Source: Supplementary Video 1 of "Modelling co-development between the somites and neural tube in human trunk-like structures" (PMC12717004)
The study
The authors grow human pluripotent stem cells into 3D aggregates called human trunk-like structures (hTLSs), a model of the developing trunk containing somite and neural tissue, and use them to study how these tissues form and interact.

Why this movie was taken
It is part of the basic description of how epithelial tissues arise in hTLSs. The cells are a human iPS line carrying ZO-1::mEGFP; ZO-1 is a tight-junction protein of epithelial cells. At 72 h after aggregation, hTLSs are embedded in medium with 10% Matrigel and retinal. Left: transmitted-light (widefield) view. Right: ZO-1::mEGFP fluorescence of the same structure, in an orange false colour. The printed clock runs from 72:30 to 96:00 h; 48 frames imply about 30 min per frame. Scale bars 100 µm. The fluorescence background is bright orange in the first frame and black in the last, so brightness may not be comparable across frames.

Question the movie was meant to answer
How do the shape of the structure and the distribution of ZO-1 signal change over this period?

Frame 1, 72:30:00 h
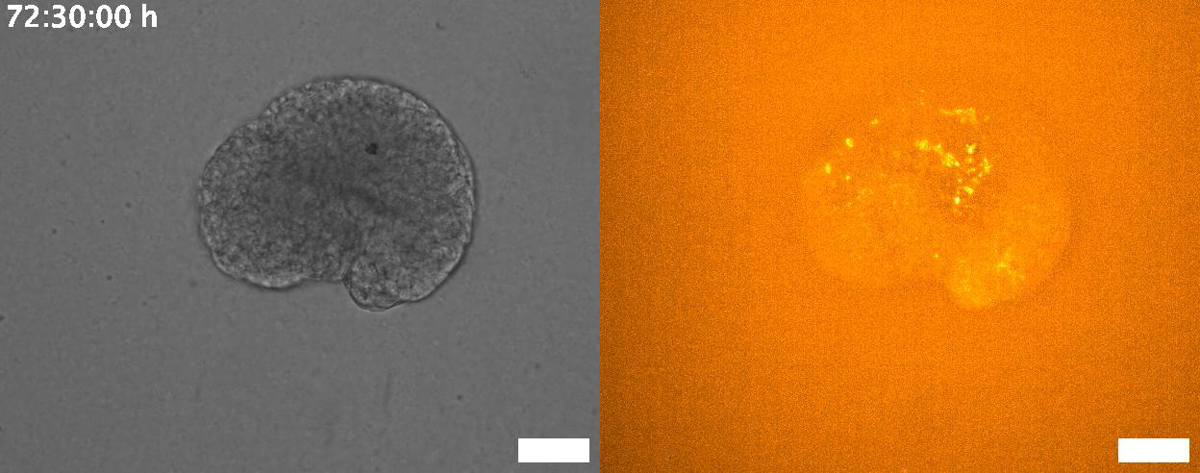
The human trunk-like structure is still a compact mass just after embedding, and only scattered groups of its cells show concentrated ZO-1. ZO-1 is a scaffold that links tight-junction proteins to actin, and in polarised epithelia it gathers around the apical face, so here it reports where cells are building an apical surface. In embryos, neural cells line up around the lumen of the neural tube, while presomitic mesoderm, a loosely organised tissue, becomes epithelial and forms somites with their apical sides inward. Matrigel supplies laminin-rich matrix that can orient the basal side, and cells with the right dehydrogenases can convert retinal to retinoic acid, which promotes neural and somitic differentiation. The experiment asks where and when this organisation appears as the trunk takes shape.

At 72:30 the aggregate is about 400 µm across, rounded but not symmetric, with a small lobe beside an indentation. No somite-like blocks or open lumen can be made out. ZO-1::mEGFP forms bright spots and short strands clustered on the side away from that lobe, plus a few isolated spots elsewhere. These are probably small apical foci, not yet joined into a continuous surface, though bright debris could account for some. The lobe has more diffuse signal, with faint strands. Neither region can be assigned to neural or somitic fate from ZO-1 alone.

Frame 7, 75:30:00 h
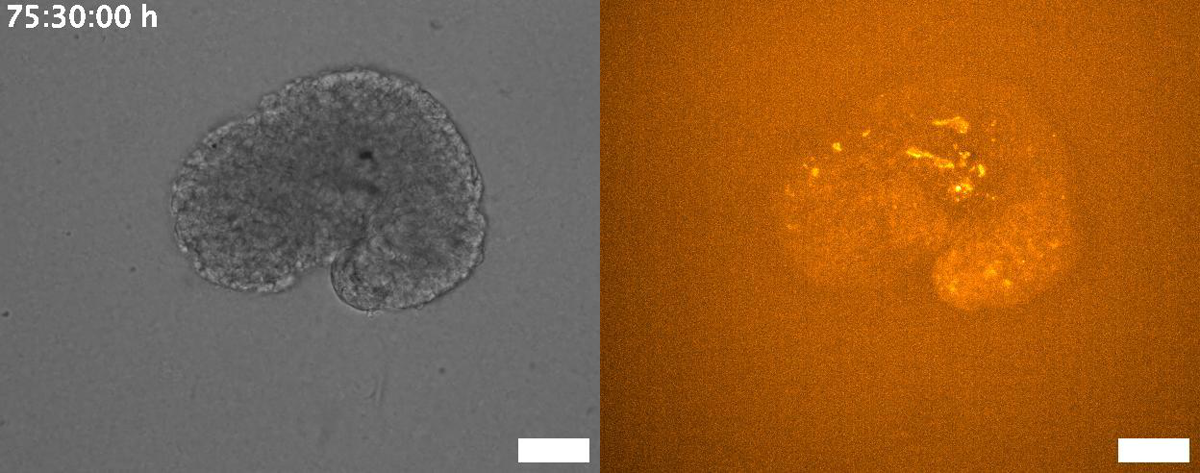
The trunk-like structure is joining separate apical foci into longer surfaces while its body lengthens and bends. In the part away from the lobe, a row of ZO-1 spots becomes a nearly continuous strand about 60 µm long, and a nearby ragged cluster becomes a compact patch. Neighbouring cells are probably aligning their apical sides and linking their junctions, an early step toward a shared lumen, though none is visible; tilting into focus could contribute. One spot overlaps a dark body, so it may be debris.

The long axis grows gradually from about 400 to 450 µm, and the cleft deepens beside the lobe, giving a bean shape. Division, cell rearrangement and flattening could all contribute. Small new ZO-1 foci appear in the lobe and near the opposite end, suggesting that polarity is starting independently in several places. The fluorescence background falls, so these foci may be partly unmasked, and brightness cannot show increased ZO-1. No somite-like units are visible yet.

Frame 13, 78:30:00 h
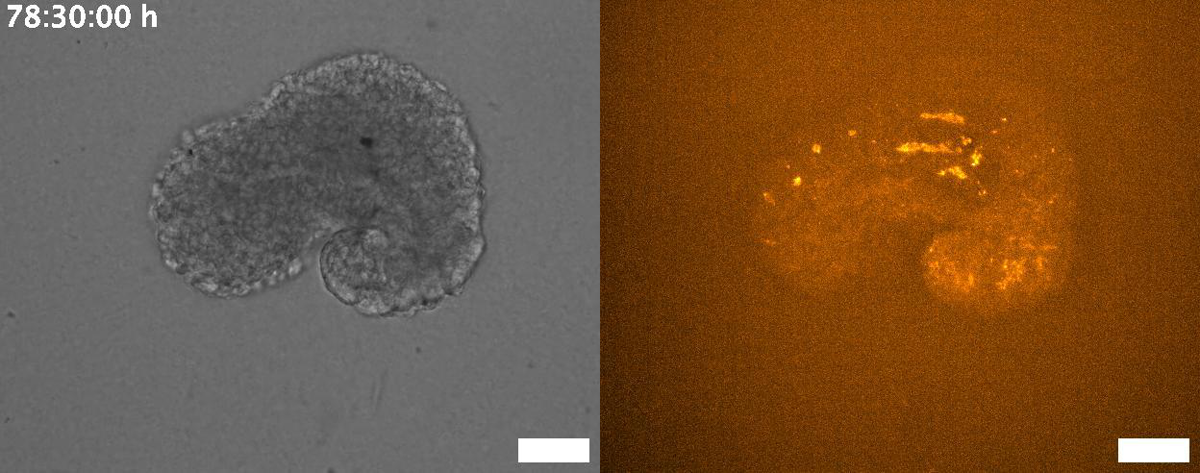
Cells in the lobe are now gathering ZO-1 into junctional structures of their own. A mostly diffuse signal becomes short, branched strands, first in the lobe's outer part by about 76:30, then in two groups, one at the rounded tip and one deeper, with a weaker gap between. Many small apical foci are probably forming or linking here. Falling background and focus shifts help reveal them, but not their changing arrangement. No rosette or lumen is resolved.

In the older region, the ragged patches become slimmer, straighter strands, now three roughly parallel ones, which suggests neighbouring cells are aligning their apical faces along a common axis. They could line separate small lumens or opposite sides of one.

The body lengthens to about 480 µm, mainly at the end away from the lobe, and flank foci move outward with it, suggesting the tissue is carrying them. The lobe's tip curls further into the cleft. Somite-like blocks remain absent.

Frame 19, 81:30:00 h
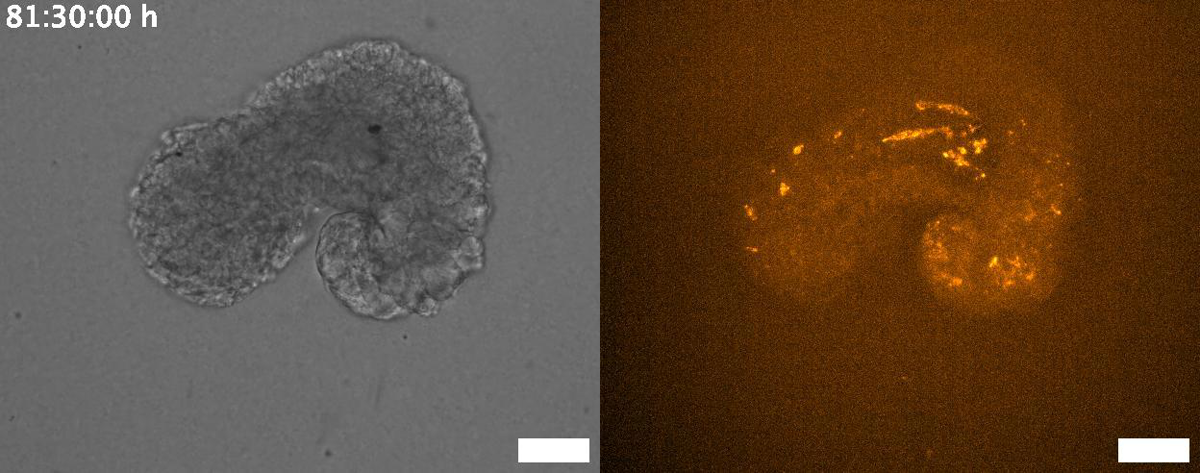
Cells in the lobe are consolidating their scattered junctions into fewer, denser apical foci. The deeper group starts as a branched network and, from about 80:00, gathers into compact ZO-1 clumps, while diffuse signal around it fades. In the tip, foci now sit along the curved margin and in a patch at its base, with a weaker centre. This fits cells grouping around shared apical points, but no closed ring or lumen is resolved, and falling background exaggerates the contrast.

In the older region, two strands persist and tilt toward each other, the longer one reaching about 90 µm. They may be opposite faces of one apical surface, or separate sheets turning as the tissue bends. The third strand noted earlier now looks like a cluster of spots, so it was probably not a stable continuous surface.

The body reaches about 525 µm, still lengthening steadily at the end away from the lobe. Flank foci travel outward with it, supporting tissue movement. The outer flank indents there, but one constriction does not show somite segmentation.

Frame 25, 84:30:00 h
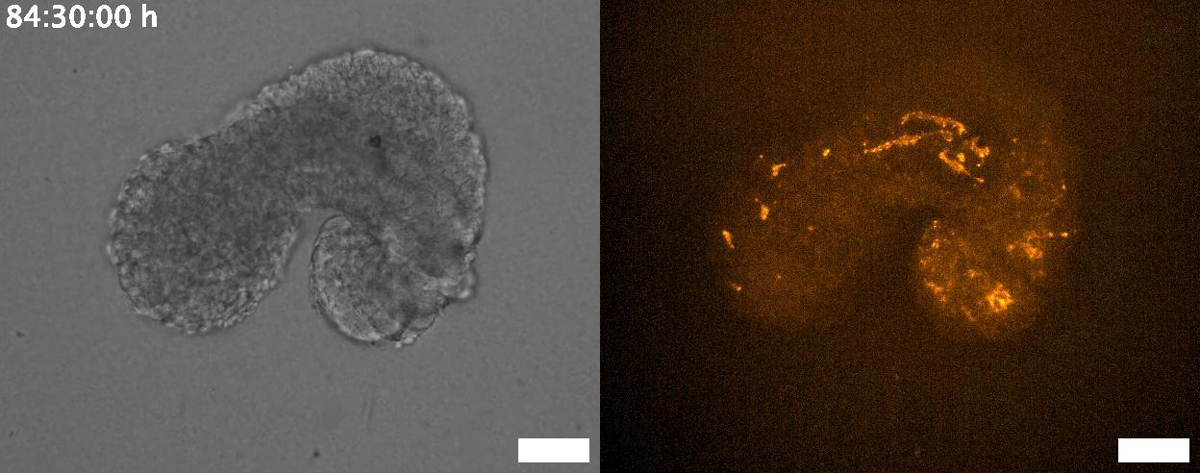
Cells in the lobe have now organised one group of apical foci into a rosette-like structure, the first closed ZO-1 arrangement here. The deeper clumps draw together by 83:00, form a ring about 35 µm across at 83:30, then become a dense mesh by 84:30. The ring was probably the rim of a small shared apical surface. Its filling could mean apical constriction, or the same surface turning face-on or shifting in focus. A second patch condenses about 85 µm away, toward the lobe's base. In transmitted light a pale line appears between the two groups from about 82:30 and is clear by 84:00, so a tissue boundary is probably already separating two polarity centres. Such units could become somites, but neither is fully enclosed and fate is unmarked. In human somitoids, a related stem-cell model, the first somites form about 10 h after Matrigel is added (PMC9050736), and this line appears about as long after embedding.

In the older region, the spot cluster rejoins into a strand about 60 µm long, so dismissing the third surface was premature. The upper strand's inner end bends toward its neighbour, favouring opposite faces of one folded apical surface.

The body reaches about 560 µm, lengthening at nearly its earlier pace, while the lobe extends outward by only about 20 µm.

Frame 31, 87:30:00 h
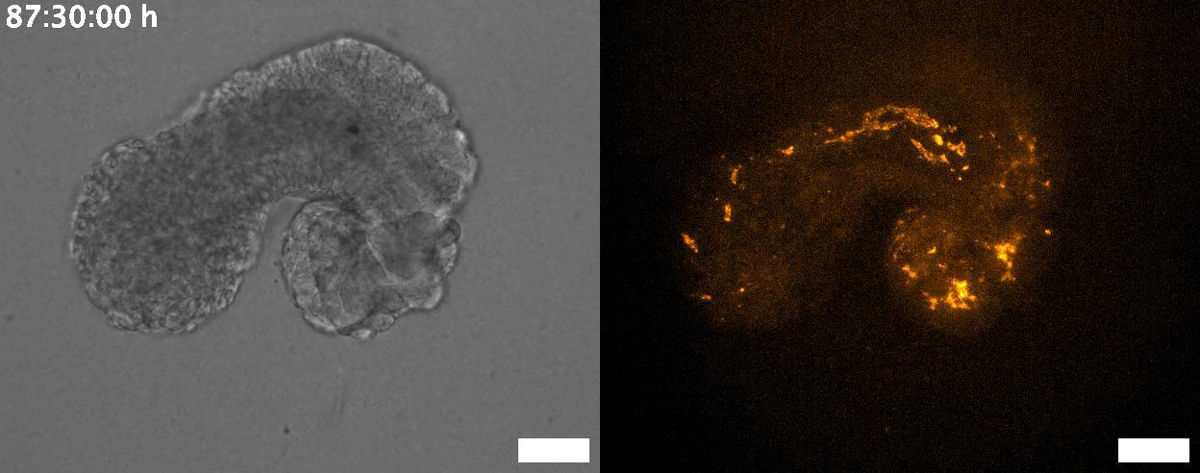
Cells in the lobe are now enclosing two tissue units with borders, not just apical foci. The pale line that first separated the two ZO-1 groups is joined by another on the lobe-base side from about 85:00 to 86:00, and by 87:30 rounded blocks stand out, with ZO-1 patches lying within or against them. This makes a somite-like arrangement plausible, though fate is unmarked and not every block has a central focus. The ring reopens from 85:30 to 86:30 before filling again, so its earlier filling was not lasting constriction. The patch about 85 µm away condenses into a branched clump by 86:00, while smaller foci gather at the tip and a faint network appears between the lobe base and the older region.

In the older region, two strands come together into a narrow loop about 115 µm long, and aligned foci extend its line along the body. Fine striations perpendicular to the outer bend suggest elongated, columnar cells. Together these would fit neuroepithelium around a slit-like lumen, but no open cavity is resolved. The body reaches about 590 µm, still lengthening almost entirely at the end away from the lobe.

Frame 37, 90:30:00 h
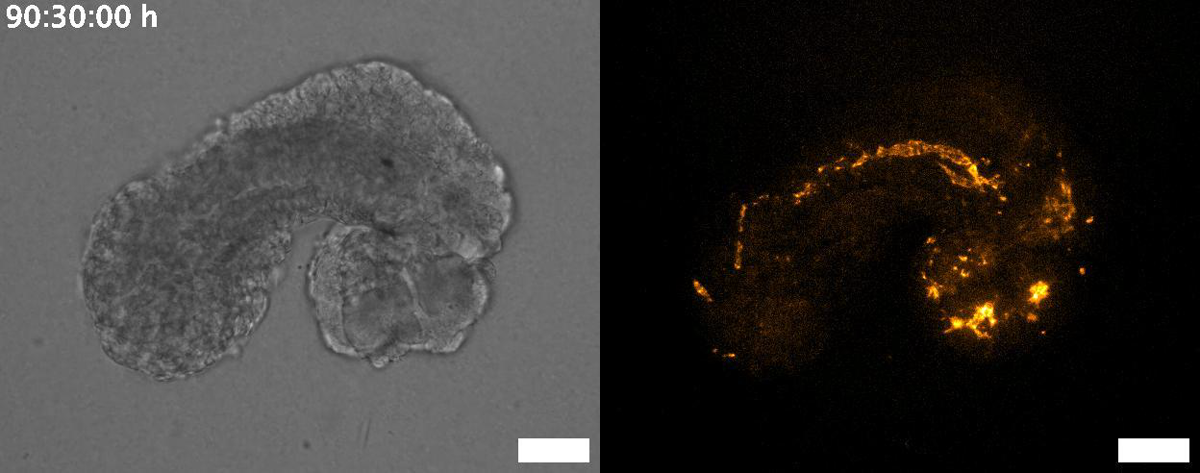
Cells in the older region are extending their apical surface into one long axis through the body. Isolated foci near the growing end join into a thin ZO-1 line about 80 µm long by 90:30, which nearly connects through a beaded stretch to the main loop. The loop narrows into a mesh-like band, probably as facing apical sides draw together. However, it closes mostly at 90:00, when the whole structure also shifts, so a tilt or focus change could contribute. Toward the lobe, the formerly separate third strand becomes linked to the band by a bright ZO-1 node by 90:30, so the two now form a fork around a narrow gap and appear to be parts of one apical surface. The emerging line supports a tube-like neuroepithelium, but no open lumen is resolved.

In the lobe, the two large ZO-1 clumps become compact and now each lies inside a rounded block with a clear pale border, strengthening the somite-like reading. Smaller foci in the tip remain scattered. The faint network between lobe base and older region sharpens into a branched patch, perhaps the next epithelialising unit. The body reaches about 635 µm.

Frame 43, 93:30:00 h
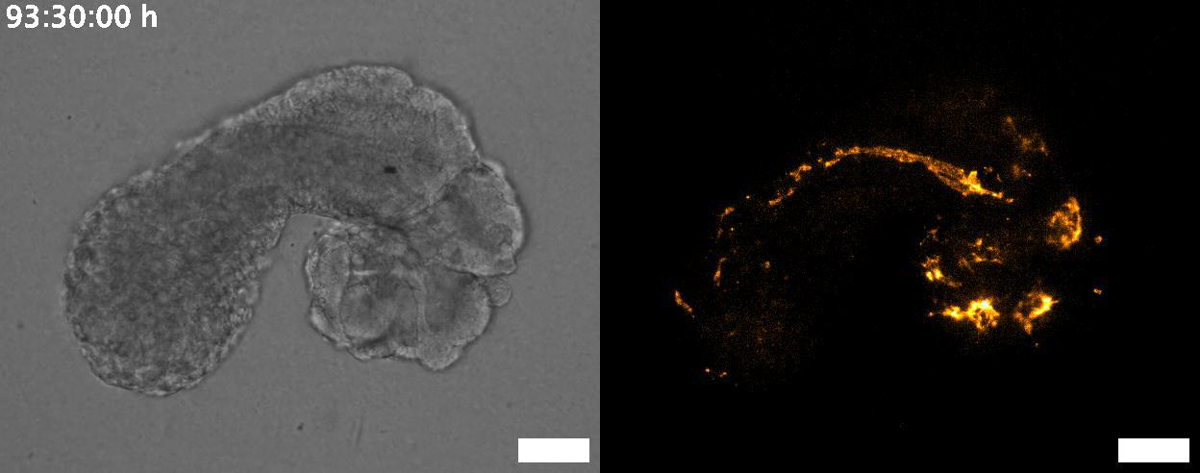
Tissue at the lobe base is becoming another somite-like unit, as the earlier branched patch suggested. Its diffuse ZO-1 network contracts into a compact, mesh-like patch about 45 by 70 µm, with a brighter rim by 93:00. In transmitted light, a pale border and a marginal notch set off its rounded block from about 91:00 and deepen into a dark cleft by 92:30. The cells are probably polarising around a shared apical surface as the block's boundary forms. In the lobe's base-side block, the compact clump opens by 93:30 into a horseshoe around a weaker centre, as an apical surface surrounding a small lumen might, though a tilt could look similar. Farther along the outer flank, a fainter branched network emerges from 92:00. This order, from lobe to base to flank, suggests epithelialisation progressing toward the growing end, as in embryonic somitogenesis, though fate is unmarked.

In the presumed neuroepithelium, the fork at the lobe-side end of the main band narrows gradually, supporting apical faces drawing together rather than only a tilt. The thin line near the growing end becomes beaded, so its continuity was not lasting, or it has partly left focus. Scattered tip foci gather into small clusters, and the body reaches about 675 µm.

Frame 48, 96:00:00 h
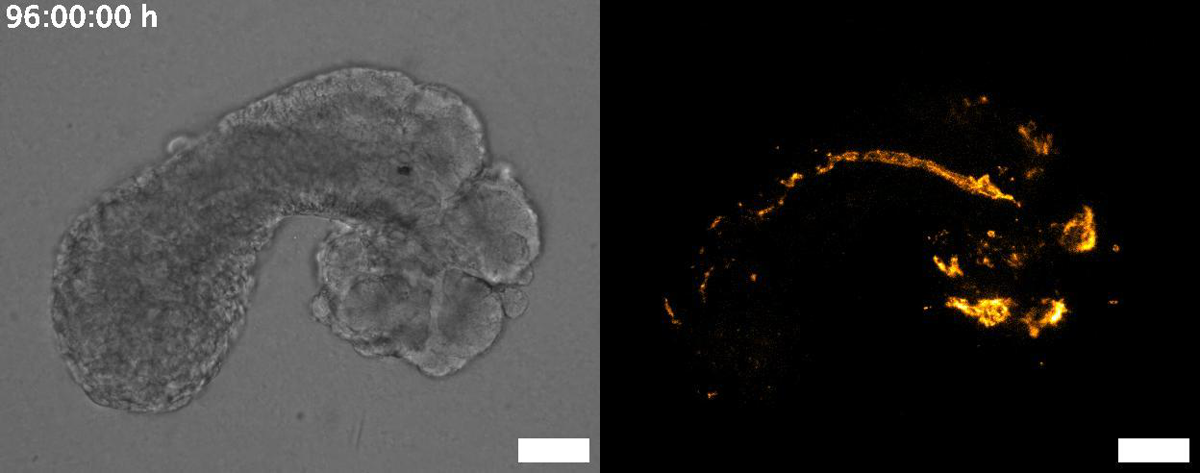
Cells on the outer flank are now forming the next somite-like unit, strengthening the case for progression toward the growing end. Their faint ZO-1 network gathers from about 94:00 into a more compact, streaky patch by 96:00. Around it the tissue bulges into a rounded block, limited on its growing-end side by a notch that was already traceable as a shallow dent at about 91:00. Its inner border is not yet distinct. Fainter foci appear beyond the notch, perhaps the start of another unit. The lobe-base block keeps its single apical patch, which by 96:00 has a bright rim around a weaker centre. In the lobe, the tip foci merge into a short strand, but a small strand between units breaks into dots, so not every focus matures.

The presumed neuroepithelium's fork closes further, leaving a slim, continuous band; its extension toward the growing end stays beaded. The body reaches about 710 µm.

Over the movie, scattered foci thus resolve into one long apical axis beside several separate centres, suggesting neural-tube-like and somite-like organisation, although fate and open lumens remain unproven.

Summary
The human trunk-like structure builds its epithelia as cells place ZO-1 at apical junctions, then join or gather these junctions into shared surfaces. At 72:30 h it is a compact mass about 400 µm across, with scattered foci. By 75:30–78:30 h, cells away from the lobe link foci into strands, while lobe cells start separate groups. A pale border appears between two lobe groups from about 82:30 h, a ring-like arrangement at 83:30 h, and rounded, bordered blocks by 87:30 h.

The older strands form a loop by 87:30 h, are joined by a third strand by 90:30 h, then narrow into one band, probably as facing apical sides draw together. Beaded foci continue it toward the growing end. A further somite-like block is set off at the lobe base from about 91:00 h, with a deep cleft by 92:30 h, and another bulges on the flank by 96:00 h. The body then spans about 710 µm, curved, with a long presumed neural-tube-like axis and several compact patches in or against somite-like blocks. It lengthens by about 13 µm per hour on average without a clear pause, mostly at the end away from the lobe, and its projected area roughly doubles. Growth, cell rearrangement and flattening could all contribute.

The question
The structure changes from a rounded mass (72:30 h) to a bean (78:30 h), then a long, bent body with blocks at its lobed end (90:30 and 96:00 h). ZO-1 changes from scattered foci to one long, partly beaded band plus separate compact patches; 84:30 h shows the intermediate state.

The movie answers clearly for overall shape and the broad ZO-1 pattern. It answers only partly for how epithelia form: one view with shifting focus cannot establish closed lumens, and fate is unmarked. Falling background also prevents brightness from measuring ZO-1 amount. Neural and somitic identities remain inferences from form.

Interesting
First, ZO-1 gathering begins before borders are visible in the first units: lobe foci gather from about 80:00 h and a border follows at about 82:30 h; the base network appears by 87:30 h and its border at about 91:00 h. On the flank, a shallow notch is traceable slightly before the network, so this order may not be general. In amniote embryos, presomitic cells also start to epithelialise well before a somite separates (PMC9919497). Whether polarity sets boundaries here is uncertain. Image membranes and fibronectin in 3D, and perturb polarity with aPKC inhibition.

Second, units mature in sequence toward the growing end. The first three borders appear at about 82:30, 86:00 and 91:00 h, uneven gaps of roughly 3.5 and 5 h; the flank's notch is traceable at about 91:00 h, but its ZO-1 patch gathers only from 94:00 h. Human somitoids make somites about every 5 h (PMC9050736), and in this study's HES7 movie the signal peaks every 5 h at a later stage. A segmentation clock is thus possible, but so few events cannot separate it from local maturation. I am moderately sure of the order. Combine a HES7 reporter with ZO-1 and MEOX1 or TCF15 staining.

Third, the growing end stays poor in ZO-1 while extending. In the HES7 movie, another structure expresses HES7 in its unsegmented end, opposite the formed blocks, so unpolarised presomitic cells are plausible here too. Its junctions may instead lie out of focus; confidence is moderate. Test with TBXT/SOX2/TBX6 staining, lineage tracing and light-sheet imaging.

